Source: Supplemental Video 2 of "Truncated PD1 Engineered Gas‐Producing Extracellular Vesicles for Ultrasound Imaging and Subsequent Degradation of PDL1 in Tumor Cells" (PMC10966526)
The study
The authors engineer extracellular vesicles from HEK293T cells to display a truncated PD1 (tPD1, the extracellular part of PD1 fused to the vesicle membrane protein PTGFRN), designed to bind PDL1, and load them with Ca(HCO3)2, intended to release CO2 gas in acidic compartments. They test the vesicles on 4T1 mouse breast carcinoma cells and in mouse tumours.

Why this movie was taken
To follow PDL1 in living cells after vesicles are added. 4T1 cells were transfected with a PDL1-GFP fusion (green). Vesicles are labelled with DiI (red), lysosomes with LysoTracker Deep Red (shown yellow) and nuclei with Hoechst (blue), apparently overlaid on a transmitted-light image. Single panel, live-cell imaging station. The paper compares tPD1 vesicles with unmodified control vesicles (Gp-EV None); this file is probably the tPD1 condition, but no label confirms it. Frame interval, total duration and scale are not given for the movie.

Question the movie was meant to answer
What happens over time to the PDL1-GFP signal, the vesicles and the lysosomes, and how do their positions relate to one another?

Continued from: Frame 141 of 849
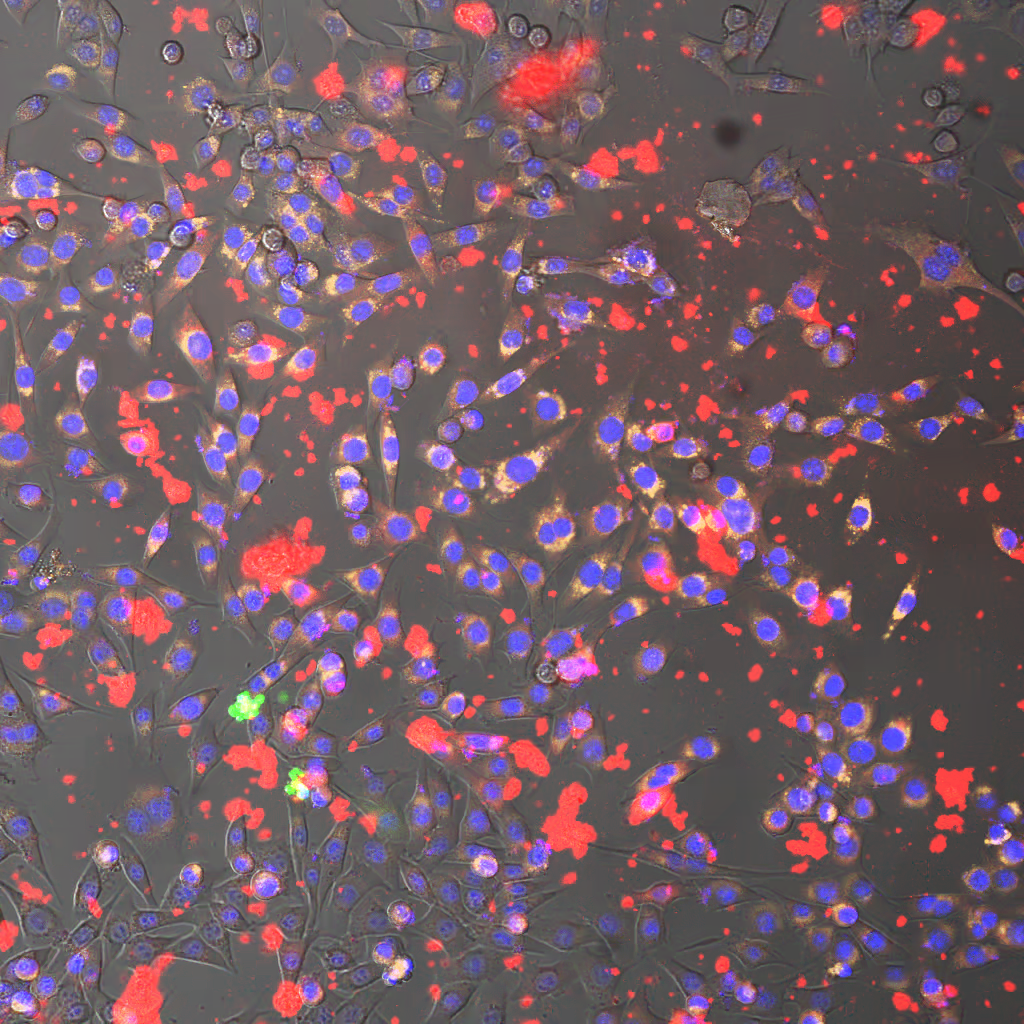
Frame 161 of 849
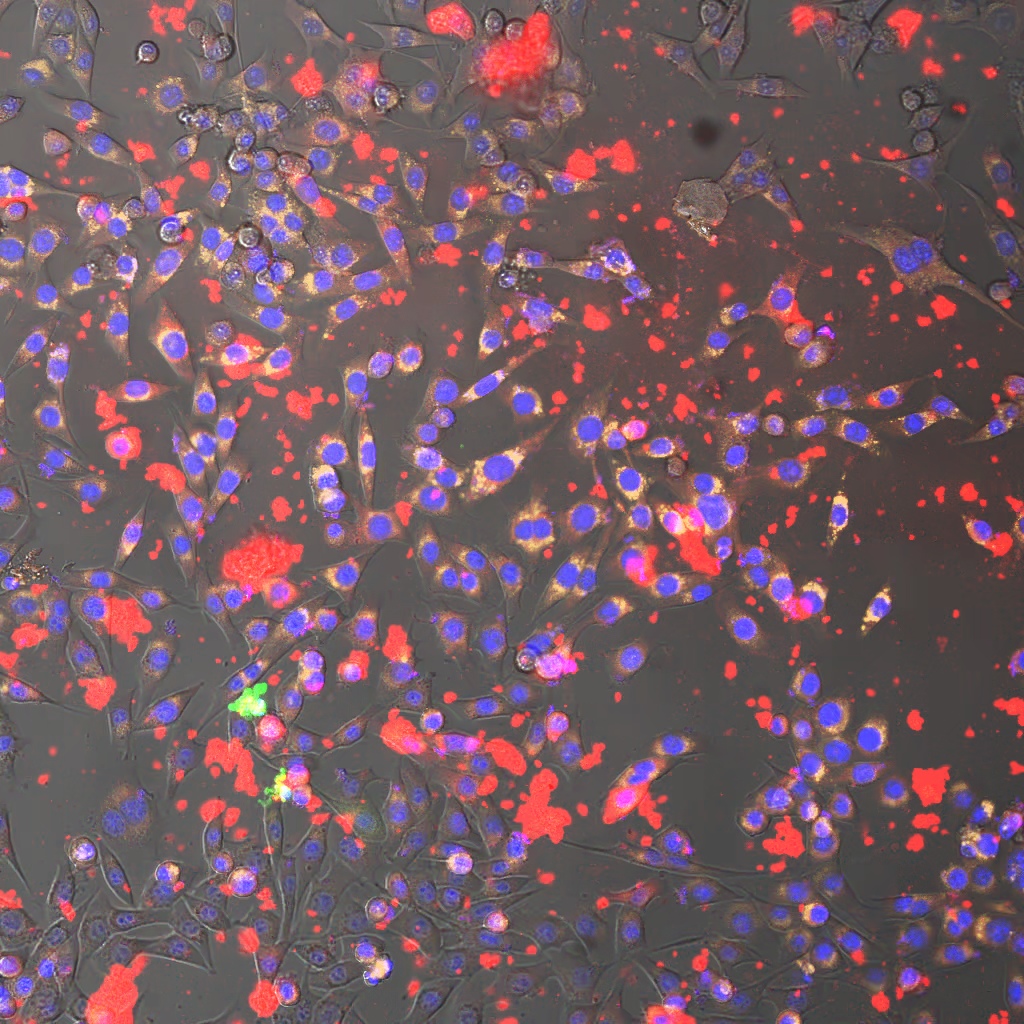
Both compact PDL1-GFP cells keep fragmenting at their surfaces, which strengthens the case for dying cells, though death remains unproven. The upper cell's rosette collapses into uneven lobes, with a paler core now off to one side. The lower cell breaks its GFP-rich border into thinner, beaded pieces around a mixed core, as if blebs were detaching or retracting into fibres. Such fragments may carry membrane PDL1 away, so falling cellular GFP need not mean lysosomal degradation. The faint GFP body beside the upper cell disappears, favouring loose debris or a shed bleb over another attached expresser. The elongated cell remains barely positive.

Between them, a rounded cell without visible GFP becomes a compact, DiI-rich sphere. Dye spreading into a compromised cell, or a vesicle coat, could explain it without PDL1. The large upper clump still shifts loosely, while perinuclear LysoTracker persists elsewhere.

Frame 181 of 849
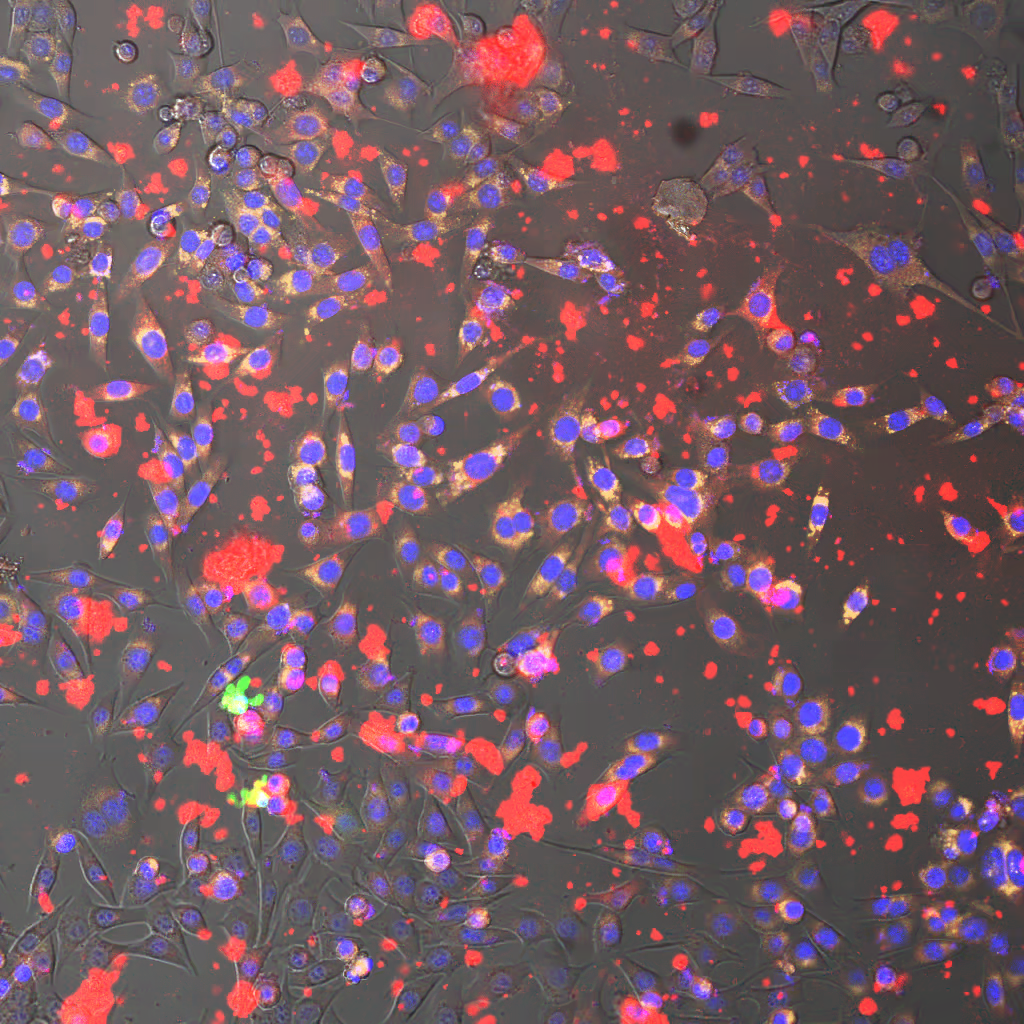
The two compact PDL1-GFP cells probably remain in a late, disordered blebbing phase, and neither shows sustained loss of PDL1-GFP. The upper cell pushes its GFP-rich lobes to one side as a grape-like cluster, leaving a pale, mixed core at the other. That asymmetry suits blebs bulging from a failing cortex better than uniform vesicle uptake.

The lower cell first keeps its thin, pale fragments, then ends with brighter, rounded GFP lobes beside a yellowish-white core. This weakens the earlier suggestion that its beads were detaching or retracting into fibres; rotation or focus could have hidden much of the signal. The bright core overlaps DiI or LysoTracker, but similar overlap has come and gone before, so it is not evidence of lysosomal delivery.

The DiI-rich sphere without visible GFP stays intact between them, and the elongated cell remains barely positive. Surrounding cells keep perinuclear LysoTracker, so their lysosomes generally remain acidic.

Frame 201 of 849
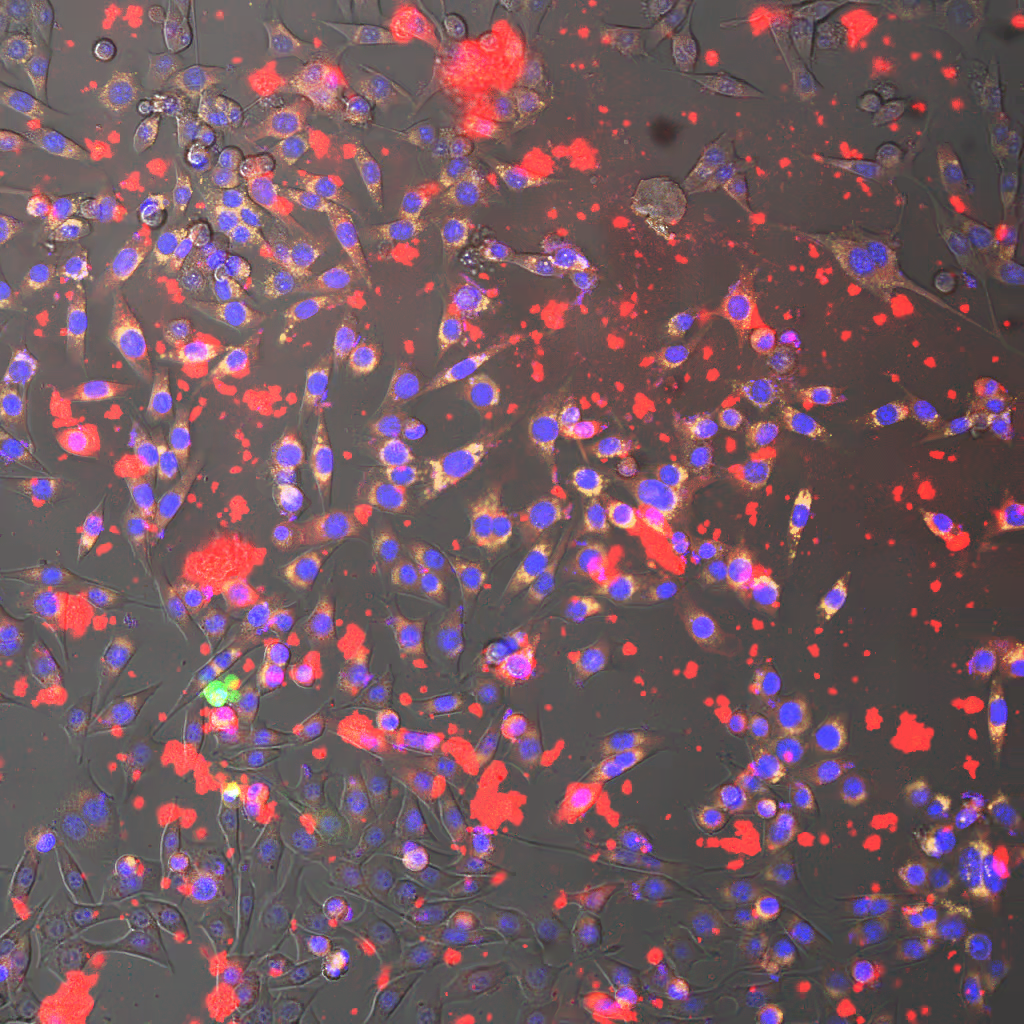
The two compact PDL1-GFP cells now diverge. The lower one loses nearly all of its GFP-only lobes: they thin to a beaded fringe, then only a small yellowish-white core remains beside its DiI-bearing neighbour. Blebs detaching, retracting or turning out of focus could all cause this. Lysosomal degradation could too, but this cell's lobes have vanished and returned before, and no GFP passes visibly into separate LysoTracker puncta. The upper cell gathers its lobes into a tighter rosette around a pale core and stays strongly GFP-positive, so PDL1 loss is still not a shared response. The elongated cell remains barely positive.

Two isolated spindle cells right of the central cluster lengthen, one growing a thin trailing process, with LysoTracker puncta strung along their long axes. They are probably migrating with acidic lysosomes intact, so the suspected damage is not culture-wide. In the cluster nearby, DiI now overlies a neighbouring cell's nucleus as well, which cell movement beneath adherent material could explain without uptake.

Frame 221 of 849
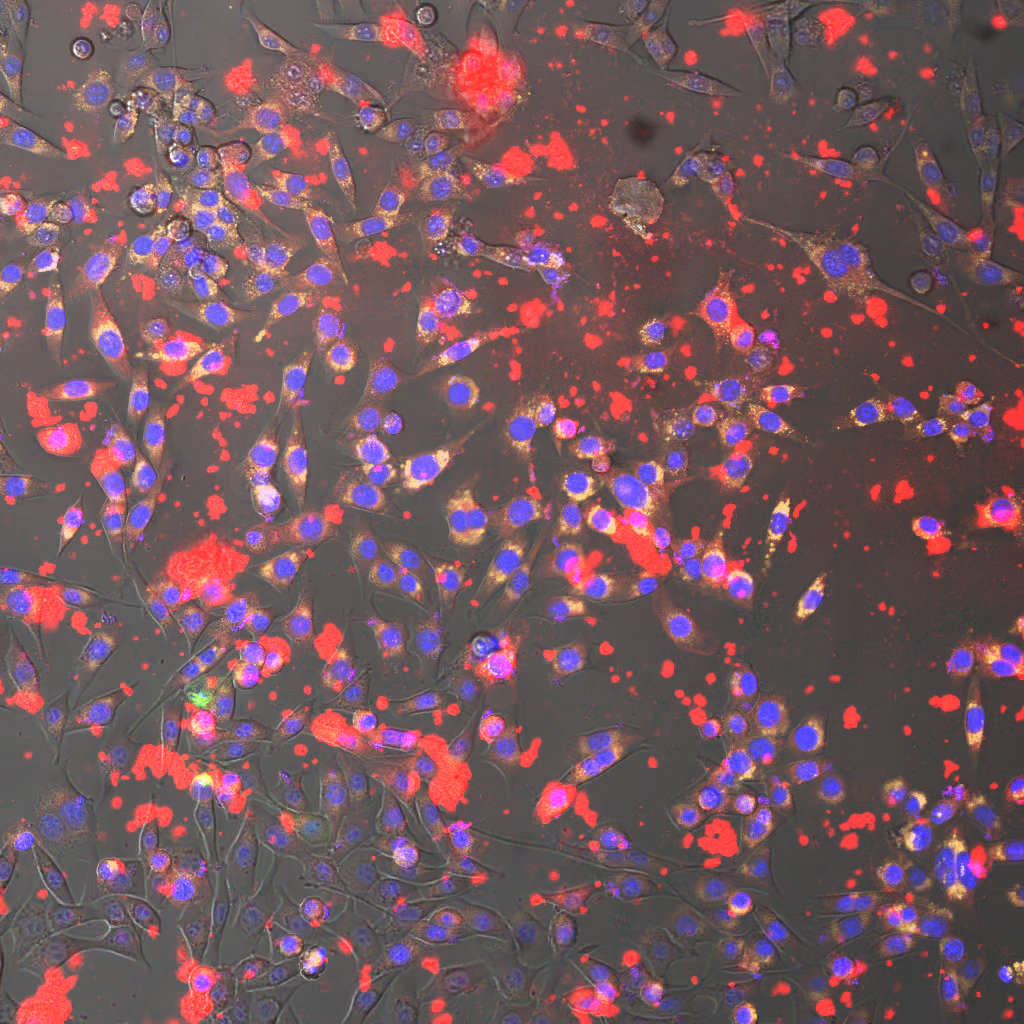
The lower compact PDL1-GFP cell now shows the clearest sign of death. Its Hoechst signal, compact at frame 201, spreads into a wider, paler disc ringed by a thin DiI line, with the residual GFP-rich mixed signal held as a cap at one side. A swollen nucleus or DNA filling a ballooned cell would give this, and both point to membrane failure and lysis rather than orderly sorting of PDL1.

The upper compact cell abruptly loses most of its visible PDL1-GFP. Its bright rosette persists early in the interval, then falls in one image step to a small, dim, ragged remnant that stays weak. Such a sudden drop, after prolonged probable blebbing, suggests bleb detachment or membrane rupture more than gradual lysosomal degradation. A local focus change or acid quenching of GFP remains possible, but the adjacent DiI-rich sphere stays bright and no GFP-positive lysosomal puncta appear. The elongated cell stays barely positive but spread and attached.

The large upper DiI aggregate compacts, and another below the central cluster reshapes, so they remain deformable. The isolated spindle cell keeps its LysoTracker-bearing trailing process, arguing against culture-wide lysosomal failure.

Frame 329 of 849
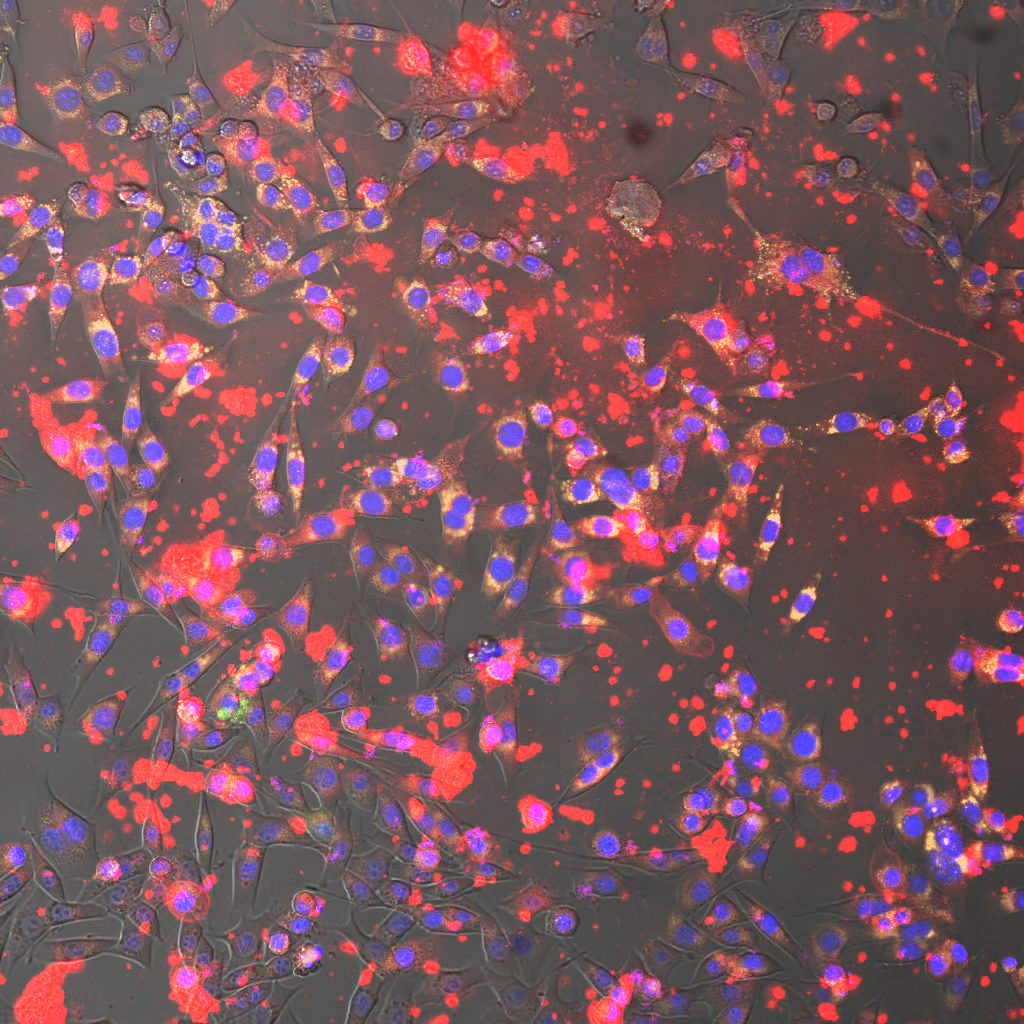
The two compact PDL1-GFP cells are now dead or dying, and their PDL1 behaves as debris rather than a pool being sorted into lysosomes. The lower cell stays a ballooned, DiI-rimmed disc whose Hoechst slowly pales, with its GFP-rich mixed cap beside it. Disc and cap then vanish together late in the interval as two DiI-rich rounded cells take their place, so detachment or displacement explains the loss better than PDL1 degradation. Apoptotic cells that are not cleared can progress to such lysis (PMC5216131), but the route here is unknown.

The upper remnant fades to scattered specks, then brightens again as a GFP spot and specks over an attached neighbour, just below DiI-bearing rounded cells. That neighbour could be dragging, engulfing or merely underlying debris. The elongated cell keeps fading but stays attached.

DiI now overlies more cell bodies, including several at the edge of the large left-hand clump, and the clump beside the central cluster becomes smaller as adjacent cells shift. Adhesion, aggregate break-up and dye transfer could contribute alongside uptake. The large, long-process cell draws its body toward one process and shows more distinct, scattered LysoTracker puncta, so its lysosomes remain acidic.

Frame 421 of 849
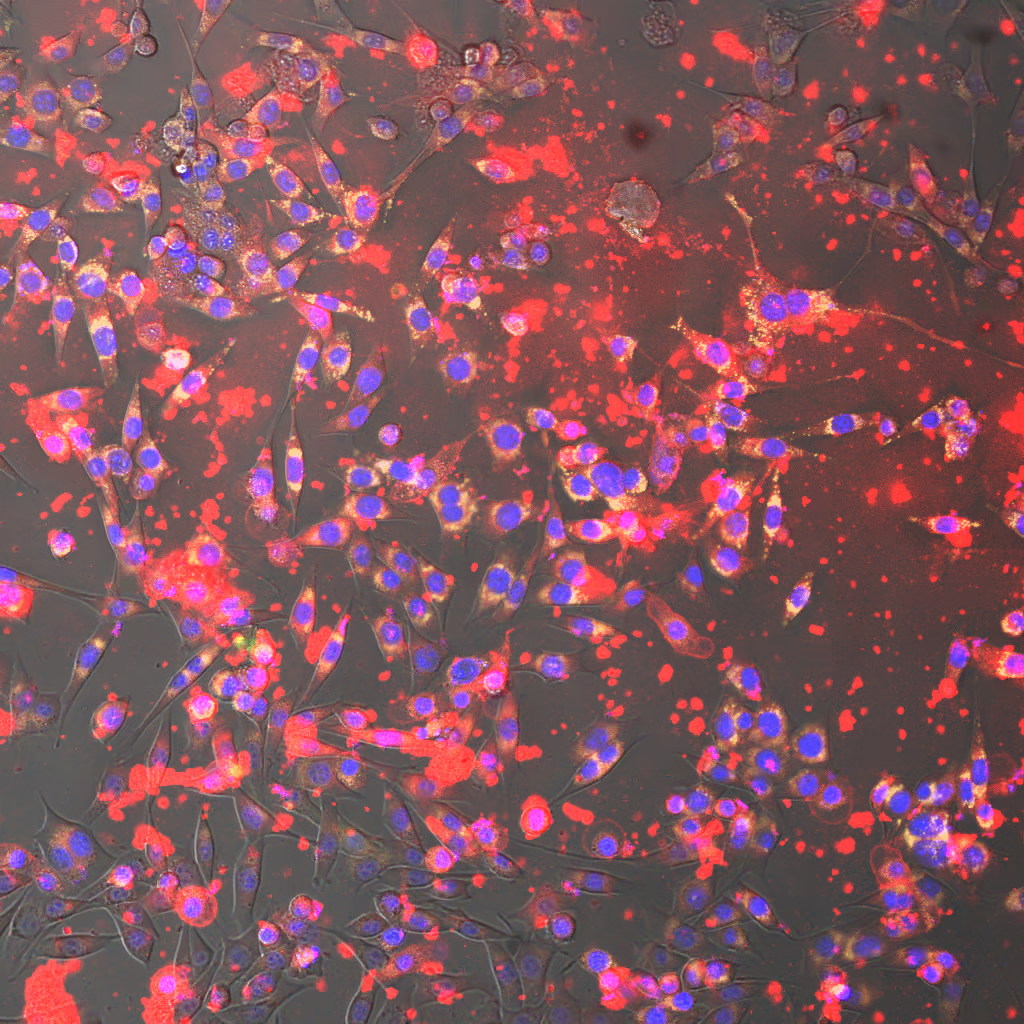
The living cells are rearranging the settled vesicle material. Beside the central cluster, the compact DiI clump stretches into a band across several cells and ends as patches on and between them. Crawling cells probably pull adherent aggregates apart, making smaller pieces that could be taken up, though surface coating looks the same. The large upper aggregate leaves early, and the cells it covered keep little comparable DiI, so it was never firmly bound.

The upper PDL1-GFP remnant comes and goes: it almost disappears near frame 341, returns by 371 as GFP specks beside a mixed patch at a DiI-bearing rounded cell, drops out again at 391, and is back by 411. Such flicker fits moving or rotating debris better than degradation. A mixed patch also returns in the DiI-rich pair that replaced the lower dead cell, perhaps engulfed debris, though LysoTracker could contribute.

The elongated PDL1-GFP cell, now only faintly positive, probably crawls past a neighbour and stays attached, so its PDL1-GFP has fallen without visible death. A few DiI-bearing spindle cells without visible GFP round up, from mitosis, detachment or early death. The long-process cell separates its two nuclei and stays mobile, with many LysoTracker puncta, so lysosomal acidity there survives beside vesicle material.

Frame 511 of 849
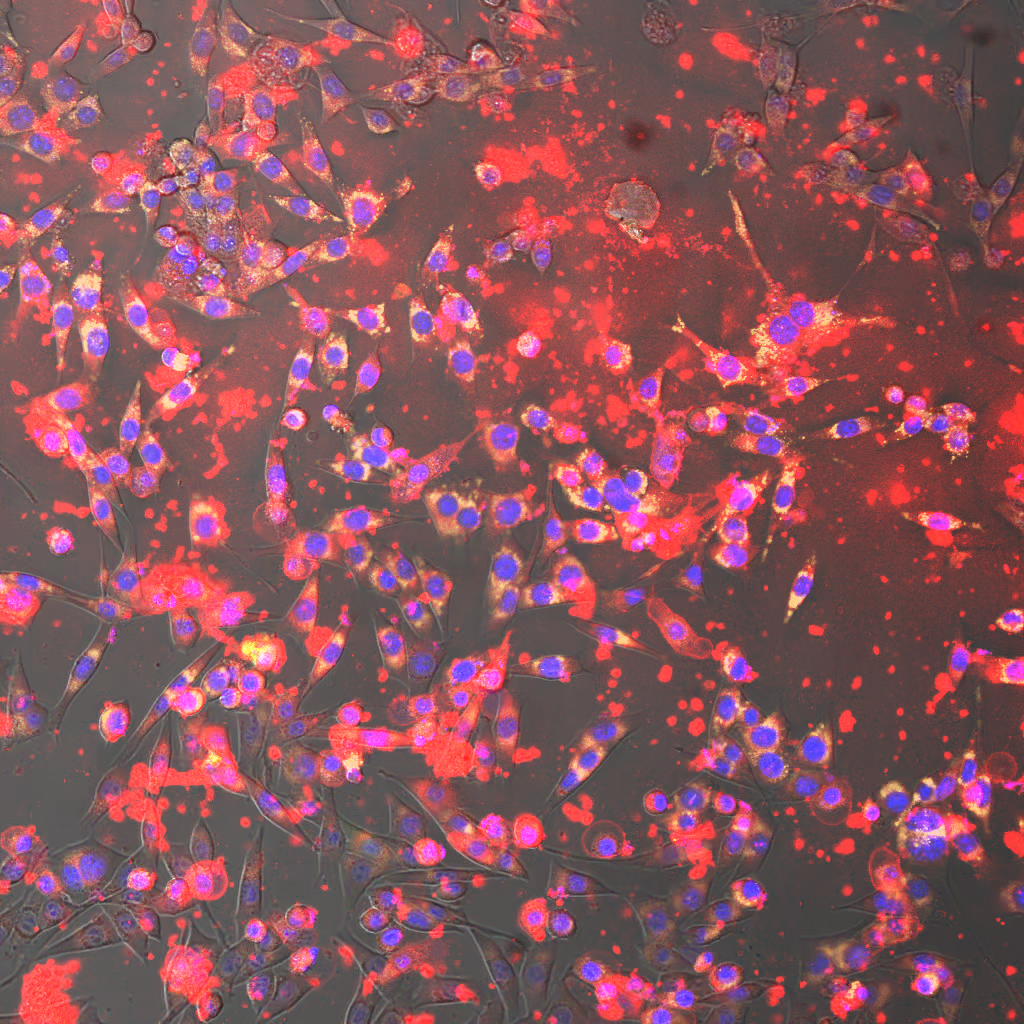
The upper PDL1-GFP remnant gathers and then thins. Its dispersed specks brighten into a cluster on a rounded, DiI-rich cell, strongest near frames 471–481, then draw into a smaller, compact mixed patch by 511 with little GFP-only signal left. A neighbour may be collecting or engulfing debris from the dying cell, which would bring PDL1-GFP close to vesicle membrane and possibly into acidic compartments. Overlap of GFP with DiI, LysoTracker accumulation, adhesion or a focus change could each produce the same patch, so vesicle-driven delivery to lysosomes is not established. The lower mixed patch fluctuates in the DiI-rich pair without a steady fall.

Several rounded cells carry thin, DiI-outlined blisters, some already present earlier and another now visible at the culture's right edge. Such ballooning fits membrane failure in damaged cells; it does not identify CO2 as the cause.

The long-process cell shortens its longest process but keeps abundant LysoTracker puncta. Most attached cells likewise retain acidic perinuclear lysosomes, so damage remains selective.

